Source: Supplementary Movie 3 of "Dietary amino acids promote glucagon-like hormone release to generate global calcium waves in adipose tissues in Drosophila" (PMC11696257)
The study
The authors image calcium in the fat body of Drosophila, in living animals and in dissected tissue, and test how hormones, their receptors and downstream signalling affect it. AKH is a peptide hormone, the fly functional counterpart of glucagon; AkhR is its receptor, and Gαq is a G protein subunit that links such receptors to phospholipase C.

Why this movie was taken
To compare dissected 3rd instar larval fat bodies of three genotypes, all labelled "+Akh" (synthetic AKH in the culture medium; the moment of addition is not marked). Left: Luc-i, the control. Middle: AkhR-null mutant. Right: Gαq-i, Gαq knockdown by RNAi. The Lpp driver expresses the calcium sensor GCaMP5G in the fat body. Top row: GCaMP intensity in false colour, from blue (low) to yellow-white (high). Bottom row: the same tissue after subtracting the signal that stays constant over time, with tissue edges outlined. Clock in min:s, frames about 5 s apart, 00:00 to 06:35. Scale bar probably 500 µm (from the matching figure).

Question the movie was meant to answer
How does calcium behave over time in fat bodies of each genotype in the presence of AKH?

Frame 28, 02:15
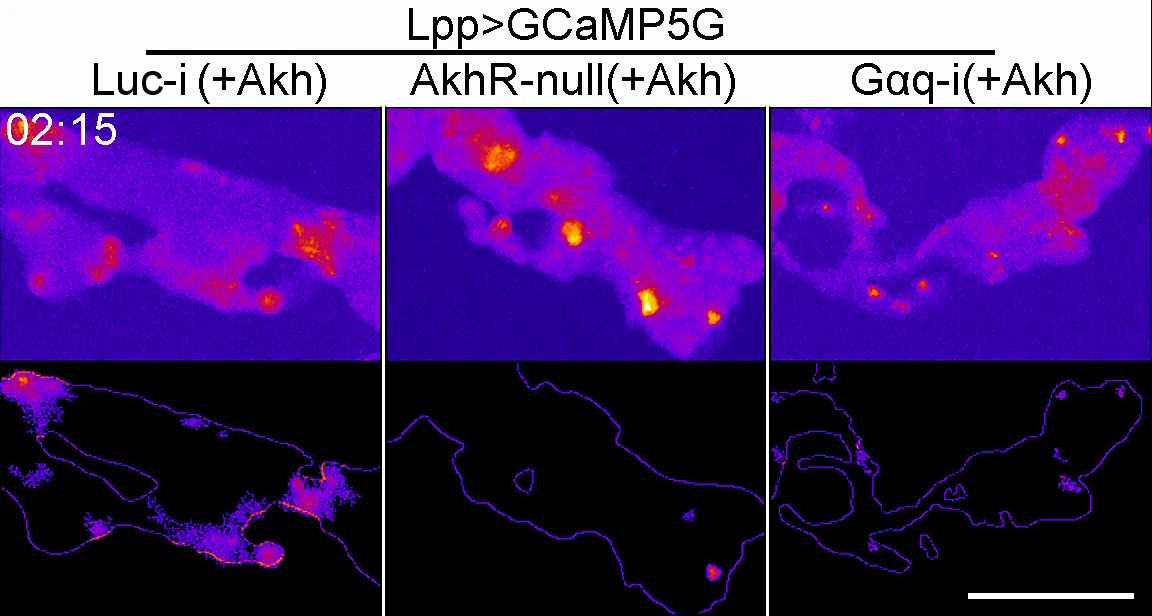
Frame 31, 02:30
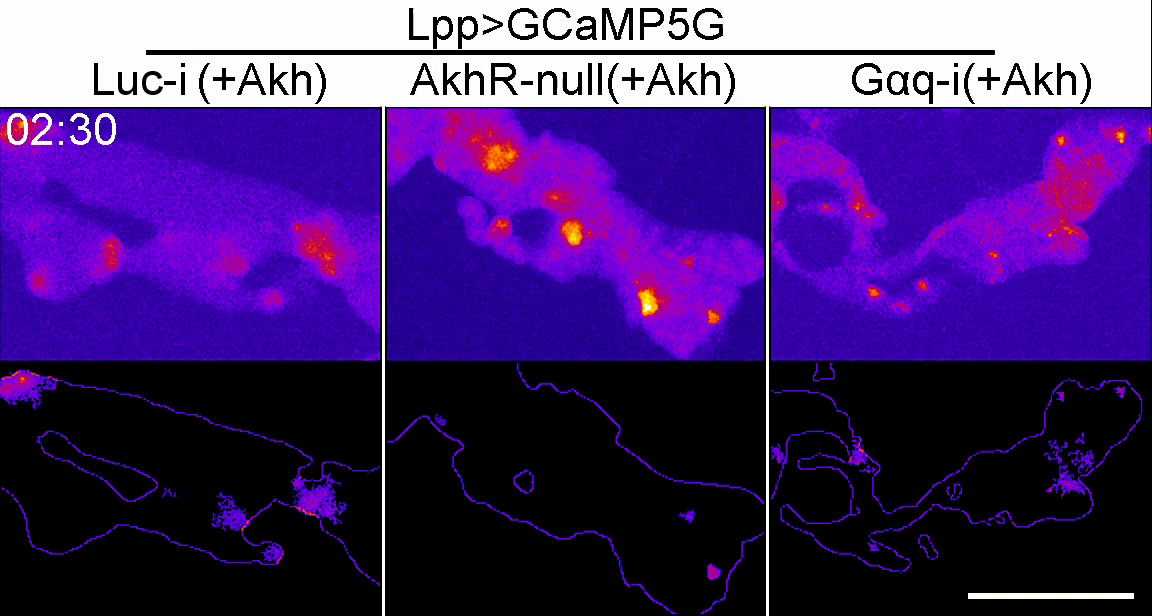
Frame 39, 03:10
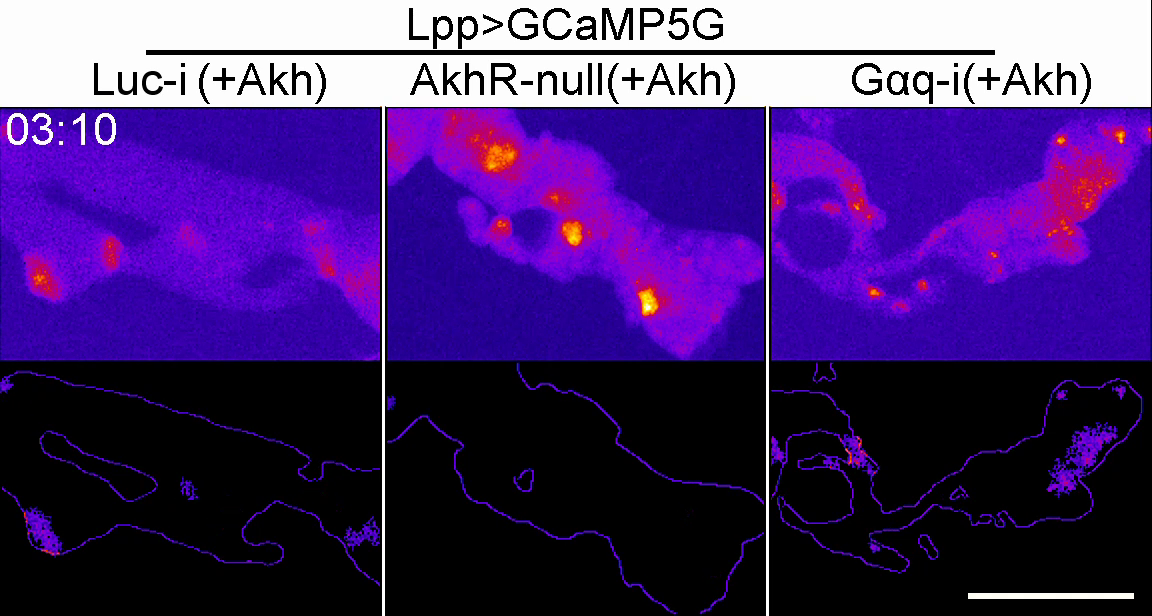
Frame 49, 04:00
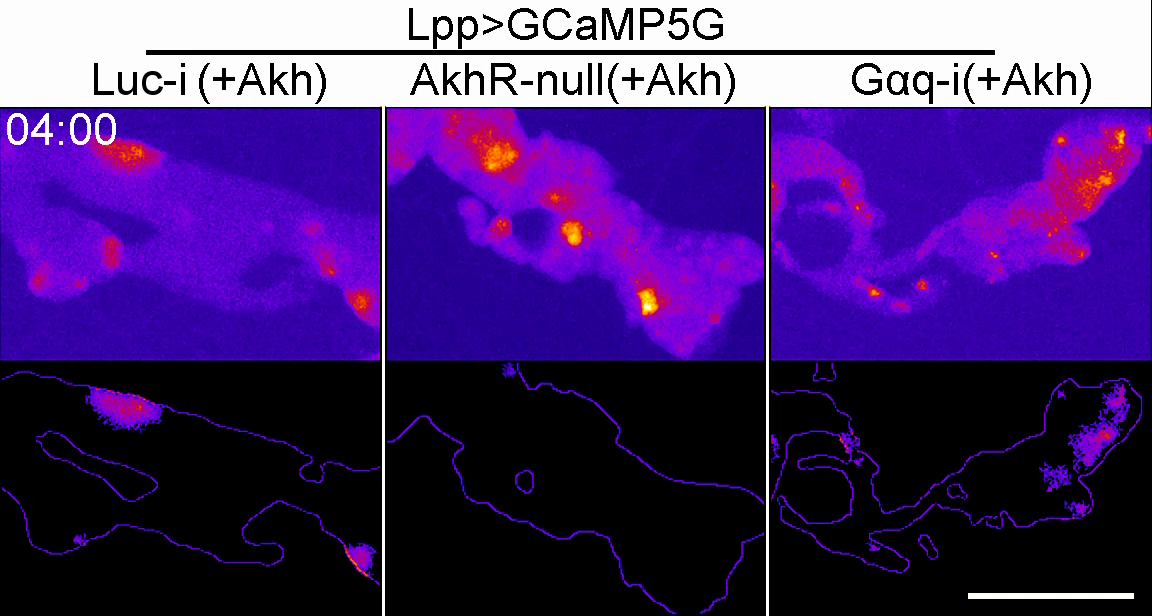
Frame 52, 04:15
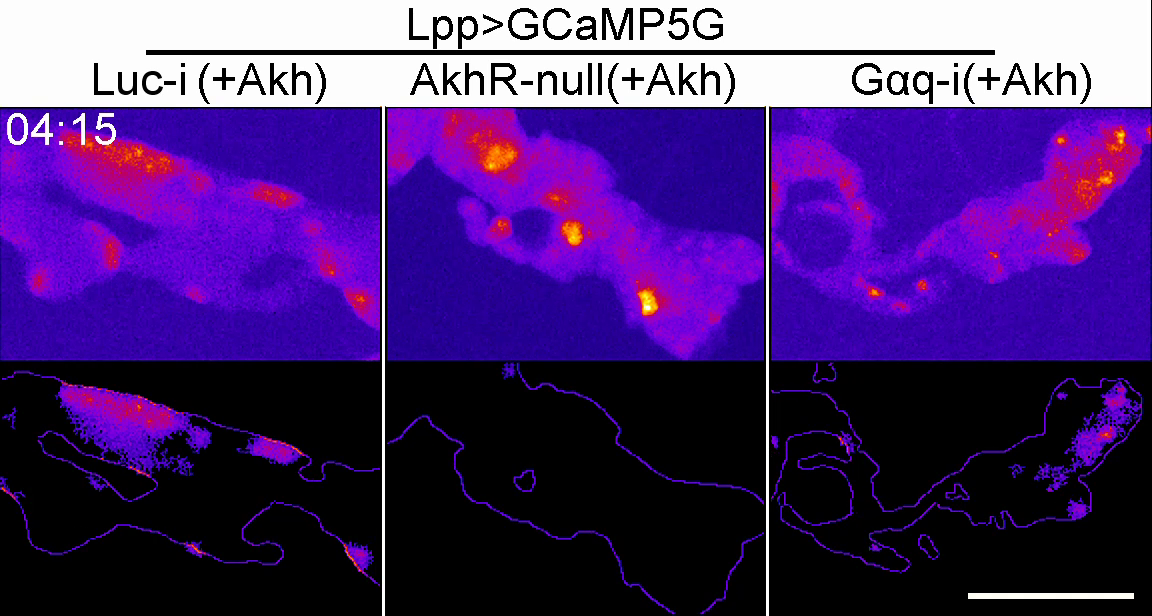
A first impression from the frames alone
The neck core may be a slow wave leaving the main tissue, relayed to the edge cells beyond the neck after each round. Seen: as the neck patch shrinks (02:25-02:45) its centre shifts toward the tissue beyond. Weak activity appears there around 03:00-03:20, and the far edge cells fire by 03:30-03:45. After round two, the neck patch drifts the same way from 05:25 to 06:00, and the edge beyond fires from 06:25. The notes treat this edge as a local oscillator on its own recovery cycle. Inference: the same data fit a delayed downstream relay at a few µm/s. Because this edge also fired at 00:10, before the first long-margin response, an unrecorded earlier round or slow re-entry through the neck is possible.

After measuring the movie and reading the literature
Slow calcium wave passes tissue neck once
In one piece of hormone-treated fly fat tissue, a slow calcium wave could be followed through a narrow neck toward a side lobe in one of two rounds; in the other the cells beyond lit late and in the opposite order, so a steady one-way relay is not shown.

The first reader proposed that after each large calcium round in control fat body, a slow wave leaves through a neck and wakes the edge cells beyond. What speaks against this comes first. It holds in one of two rounds. In round two the neck rises at 294 s, the cells just beyond wait until 339-345 s, and those further out light earlier, at 332-335 s, so the order beyond the neck is reversed. In round one the far edge is also lit by a separate spot at the field border. Neither other movie opened shows an ordered relay through a neck; in Supplementary Movie 5 the side arm fires late, but across a silent step. Cutting the neck or widening the field, the tests that would decide, cannot be done here.

What is seen in round one is good. Signal rises in the neck at 107 s, its flank at 132 s, and further positions at 143, 157, 170 and 177 s, at about 3.4 µm/s. Only 0.7% of 1500 random segments are as well ordered (|r| at least 0.99), although my path was chosen by eye. Drift, repeated frames and saturation do not explain it.

A second feature is weaker. After each far-edge event, part of the region just beyond the neck brightens again, and 23 of 70 grid sites peak at all four times, while the neck core peaks twice. I first called this a return wave. Peak times along the strip are nearly flat, amplitude fades with distance, and the second event is absent from the authors' subtracted row, so its direction is not shown. That it makes the strip refractory and delays the second outward wave is untested. Its interval near 100 s is within periods the paper plots for 100 ng/mL AKH, so a local oscillator would do.

Frame 1 resembles 195-205 s, compatible with an unseen earlier round.

The mechanism was not tested in this tissue. The source paper reports slow, gap-junction-dependent local waves with several pacemakers ex vivo and plots about 3 µm/s. Figure 2H shows this tissue only to 75 s. Wing disc work already describes refractory periods and waves confined by folds.

I give 70% to ordinary local waves, passing the neck in round one, mixed with activity arising or entering beyond it, and 15% to a far edge driven by the neck each round. What is left as new is one slow front through one neck: a small case of a known kind.

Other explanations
1. Far edge and strip are local oscillators, round 1 order being a phase wave. For: several independent pacemakers ex vivo (paper text); the strip's roughly 100 s interval lies within published periods at 100 ng/mL AKH (Supplementary Fig. 3B); border spot; round 2. Against: ordered intermediate positions in round 1. Neck-to-edge delays 114 and 94 s cannot decide with two rounds. Probability 0.4 for the far edge (overlaps the best explanation, which allows such activity).
2. Entry from outside the field or a hidden layer. For: round 2 order from the border inward, border spot. Against: round 1 order. 0.5 for round 2, 0.1 for round 1; widening the field cannot be done here.
3. Return wave re-enters the main tissue and starts the next round. Against: no neck-core peak after either edge event, 0 of 2; amplitude fades to about 12-14 at the neck side. 0.05 within the field.
4. Return activity is scattered light from the bright edge. For: amplitude falls with distance, absent in the subtracted row in the second case. Against: strip peaks come 15-25 s after the edge. 0.2 for the return activity; under 0.05 for the round 1 front.

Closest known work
Nearest: PMC11696257 (source, opened in passages): same tissue, same slow local waves, speed, AkhR and Inx2 dependence. Left as new: only that one such front can be followed through a neck in the quiet time after a main round (1 of 2), and that cells beyond can fire more often than the neck. PMC5317010 (opened, passages): wing disc waves with refractory periods, gap-junction dependence, and waves confined by hinge folds; different tissue, 15-18 µm/s in the pouch. PMC4980486 (opened, passages): slow recurring IP3-receptor waves in wing discs, about 0.4 µm/s. PMC8601605 (opened, passages): initiator and standby cells, Gαq-dependent waves; allows a lobe with its own initiators. PMC6180170 (search entry only): hormone-driven calcium waves in liver lobules.

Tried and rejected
One-way relay after each round: failed in round 2. Repeat in Movie 5: withdrawn after peak times along the arm showed a silent step. A return front moving back to the neck: direction not shown and second event missing from the subtracted row. Re-entry through the neck: 0 of 2. Relay against oscillator from delays: undecidable with two rounds. Random-pair lags in the main movie mix fast margin and slow neck activity, so were not used for speed. The round 2 straight-line speed (3.6 µm/s) hides a step and a reversal, so is not used.

